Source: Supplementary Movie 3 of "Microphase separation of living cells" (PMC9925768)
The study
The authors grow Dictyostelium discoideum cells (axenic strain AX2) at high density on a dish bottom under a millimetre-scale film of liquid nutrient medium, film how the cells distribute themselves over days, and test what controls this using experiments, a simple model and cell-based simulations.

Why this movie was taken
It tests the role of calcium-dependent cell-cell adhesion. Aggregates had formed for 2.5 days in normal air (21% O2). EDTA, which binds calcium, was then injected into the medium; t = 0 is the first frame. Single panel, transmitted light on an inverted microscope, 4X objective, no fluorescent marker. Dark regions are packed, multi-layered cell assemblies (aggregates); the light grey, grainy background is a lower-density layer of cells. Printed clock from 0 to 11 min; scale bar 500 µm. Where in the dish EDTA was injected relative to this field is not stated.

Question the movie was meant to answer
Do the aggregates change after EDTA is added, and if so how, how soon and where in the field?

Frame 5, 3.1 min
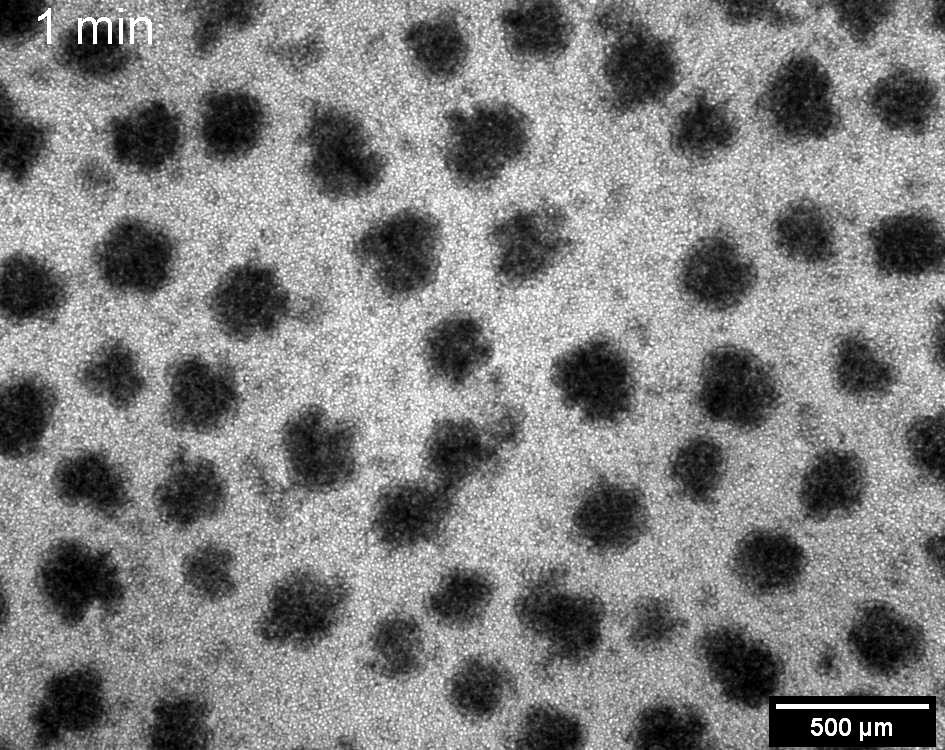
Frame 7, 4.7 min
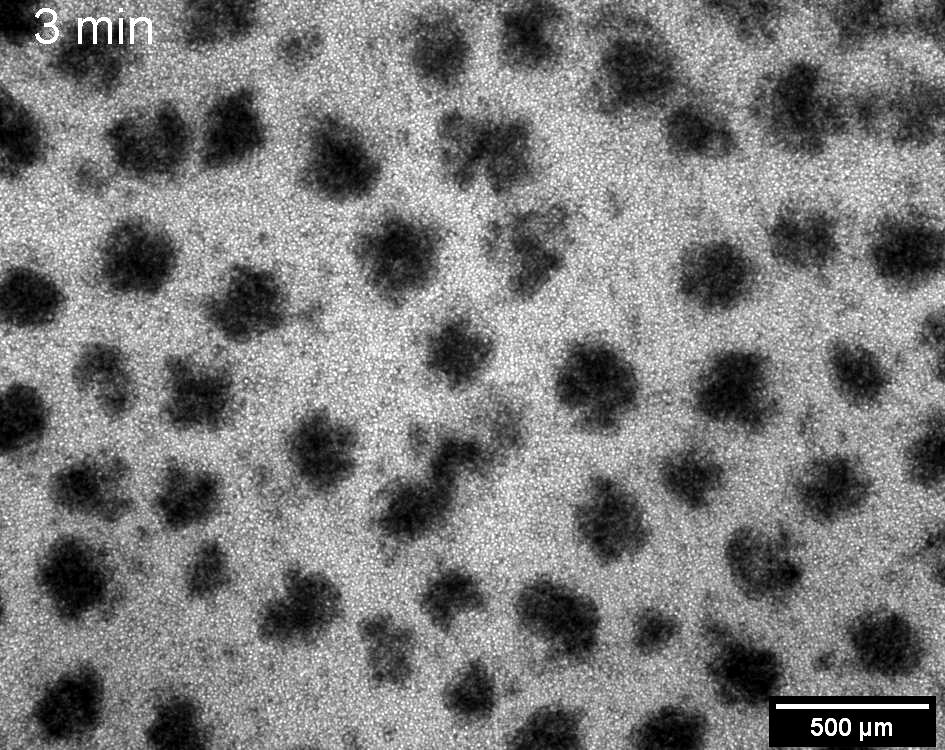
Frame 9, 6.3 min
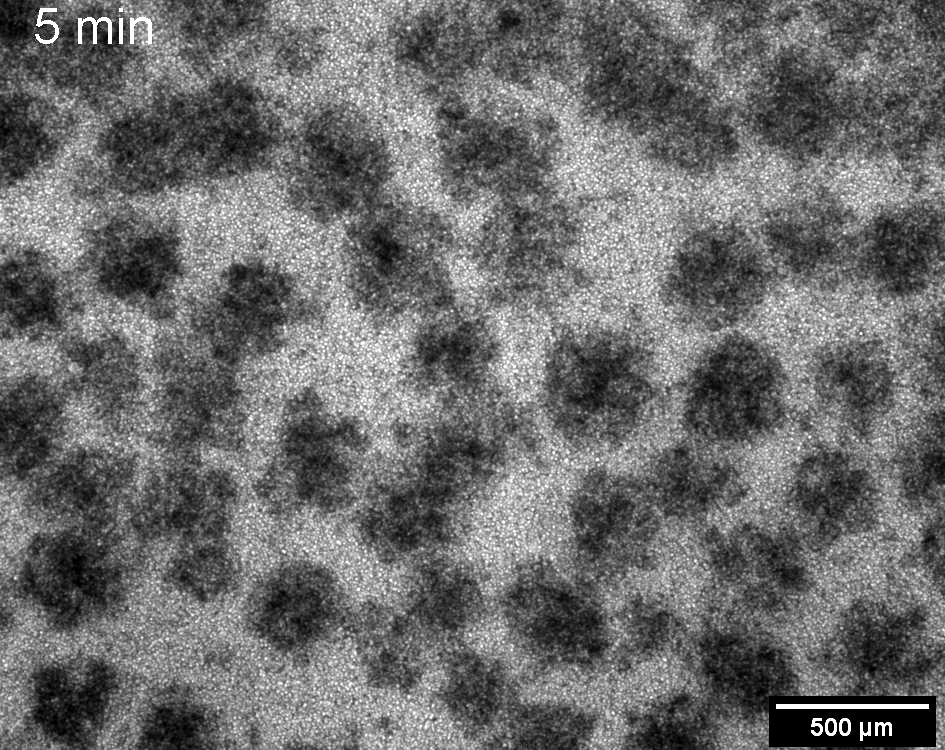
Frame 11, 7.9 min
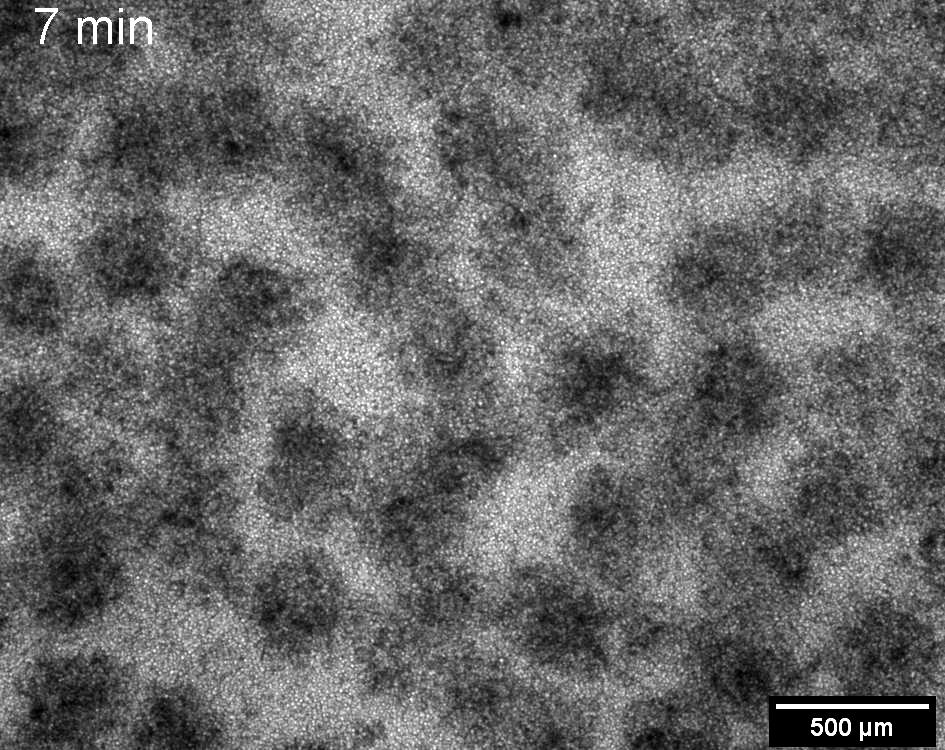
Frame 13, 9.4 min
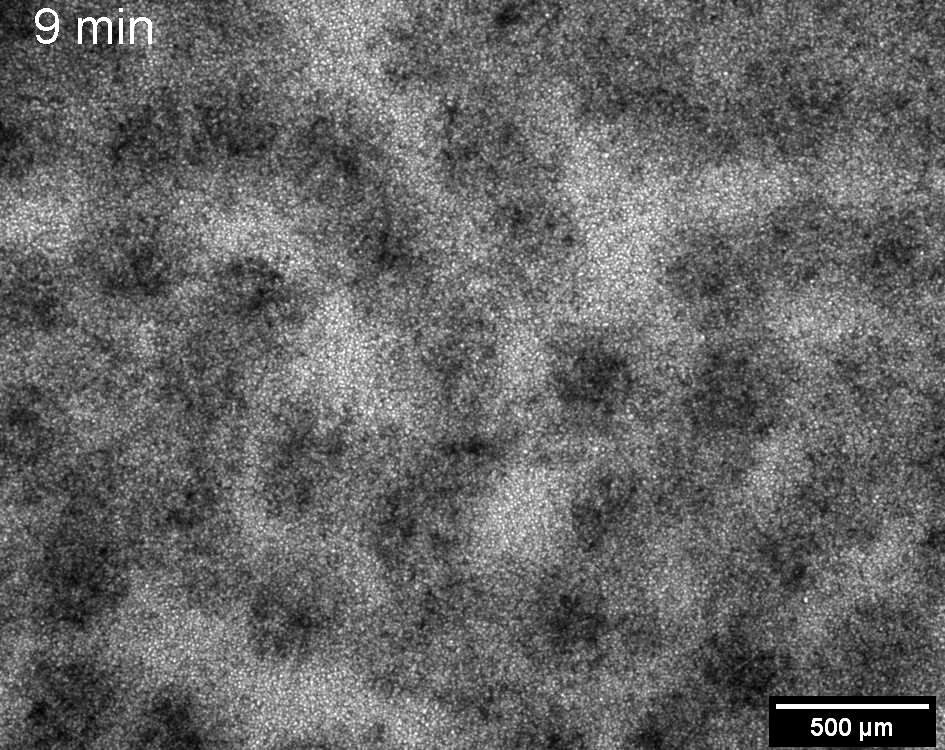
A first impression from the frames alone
Mounds fail by patches, and some hollow out while part of the rim stays dark. Seen: at 3 min several mounds do not pale evenly. The mound above and right of centre is pale over most of its area but keeps a dark block on its lower side. The lower-right mound and some small left-hand mounds have pale interiors beside darker rims. At 6-7 min the central mound is a dark crescent around a paler middle. A pile shedding cells only from its edge, or slumping evenly, should keep its darkest point near the middle until late. Inference: patches of cells may come apart as units, like fracture along weak contacts, or the tallest central part may spill first. A third option is that oxygen-poor core cells adhere less. A pre-existing thin spot or fixed noise-scale mottling is the main alternative.

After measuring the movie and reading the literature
Amoeba piles fade unevenly, mostly without hollowing out
After calcium is removed, a minority of Dictyostelium cell piles (about 12 to 15 of 41 in the first minute of visible change) fade in patches, and do not fade evenly, but the patches mostly open to the edge and the centre usually stays darkest, so hollowing is not a general rule.

What is missing comes first. There is one EDTA field, no injection control, no resolved cells and no depth information. The cause of uneven break-up is therefore untested; only its pattern in 41 piles can be described.

The first reader said that piles of Dictyostelium cells fail by patches and that some hollow out behind a dark rim. The patches are real but fewer than they look. Piles crawl and reshape before EDTA acts visibly, and moving an intact pile by 7-8 pixels is enough to imitate loss at its edge. After each pile is realigned separately, 15 of 41 are patchier than early motion at 2->3 min and 28 of 41 at 3->4 min; the uncorrected counts were 24 and 30. Against a stricter limit, the change over the first two minutes, only 6 and 7 pass, or 10 over an equal two-minute span. Camera noise is not the cause: a simulated even fade leaves 0.08 unevenness against the measured 0.195.

Hollowing is uncommon. The average pile stays darkest in the middle in every frame. At 3 min the centre is paler than the mid-ring in 3 of 41 piles, at 5 min in 9, as profiles flatten. An injected 15% crater would have been visible in the group average, and injected 60% central craters were found in 40 of 41 piles. After realignment, 15 of 16 strong early patches open to the edge, in 12 of 41 piles. A minute later that preference has gone: 5 edge and 9 enclosed. So some late central loss is possible, though slumping would do the same.

The named cases mostly hold: the lower-right mound turns from solid to horseshoe, the small left mound keeps two dark ends, and the pale mound keeps a dark block but was thin already. The central crescent appears only at 6 min.

The likeliest reading is uneven loosening of lobed, moving piles, first from their sides (about 55%, inferred). A slight top-first trend fits uneven EDTA arrival, but patch directions are nearly random. Baseline darkness does not predict which pile pales first. One-sided loss also occurs without EDTA, in an aggregate under low oxygen.

The paper reports dissociation and its timing across the well, not its pattern within a pile. The nearest outside paper opened describes cancer organoids shedding groups of cells. What remains new is a modest description. The supplement's dose implies about 5 uM, whereas the movie card says 5 mM.

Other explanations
1. Ordinary crawling and displacement of mounds, or injection flow, gives the patches. For: simulated shifts give false edge patches; only 6/41 exceed two-minute early motion; realignment cuts 24 to 15. Against: 15 and 28 of 41 still exceed realigned early motion; 0-2 strong patches before against 16 after. About 15% as the main cause.
2. Tallest central part spills first. For: loss follows depth at 3->4 min (r 0.52), realigned patches there are 9 enclosed of 14, the profile flattens by 5 min. Against: uniform fade gives r 0.17-0.69; at 2->3 min r is 0.00 and the centre/mid ratio rises. About 10% for the early patches; plausible later.
3. Fracture into cohesive units. For: dark blocks persist a minute or more (mounds 41, 14, 27). Against: blocks fade in place; none was followed as a unit. About 8%.
4. EDTA front sets which side fails. For: top-first trend. Against: patch directions nearly random (resultant 0.25, p 0.08 at 3 min; p 0.04 at 2->4 min). About 7%.
5. Oxygen-poor core adheres less. For: the paper models lowest oxygen at the aggregate centre. Against: centre stays darkest on average, early patches open to the edge. About 3%.
6. Noise or pre-existing pale spots only. For: mound 17 was thin already. Against: noise null 0.08; mound 41 was centrally dark. About 2%.

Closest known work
PMC9925768 (source, passages and supplements opened) is nearest: same movie, reports EDTA dissociation and well-scale timing; says nothing on where within a mound it begins. Left as new: only the within-mound description, in one field. PMC6137025 (passages opened): ovarian cancer organoids shed single cells or groups (49% of 85 OV90 events by groups); loss in groups is the same idea, but spontaneous and in human cells. PMC3515798 (opened, no match for EDTA, dissociation or cohesion). PMC8378850 (abstract only): outward-moving dense ring under hypoxia; colony scale, no EDTA. PMC11949850 (abstract only): spheroids disintegrate under confinement; mechanical. Nine searches found no spatial account of EDTA break-up in Dictyostelium aggregates; they cover titles and abstracts only.

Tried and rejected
General hollowing: mean profile stays centrally peaked and no common crater of 15% or more at 3 min. The uncorrected 27-of-29 edge count: partly produced by mound displacement, so replaced by 15 of 16 after realignment. Edge preference at 3->4 min: not found. Closed-dip count: too blunt. Loss-depth correlation as evidence for central failure: a uniform fade gives the same. Whole-mound thinness or size as predictor: not significant. Shared direction of loss: weak. Checking the clock against Movie 5: inconclusive (pair 60->62 spans a title card). Minimum-pixel patch location: dominated by rim pixels, dropped.

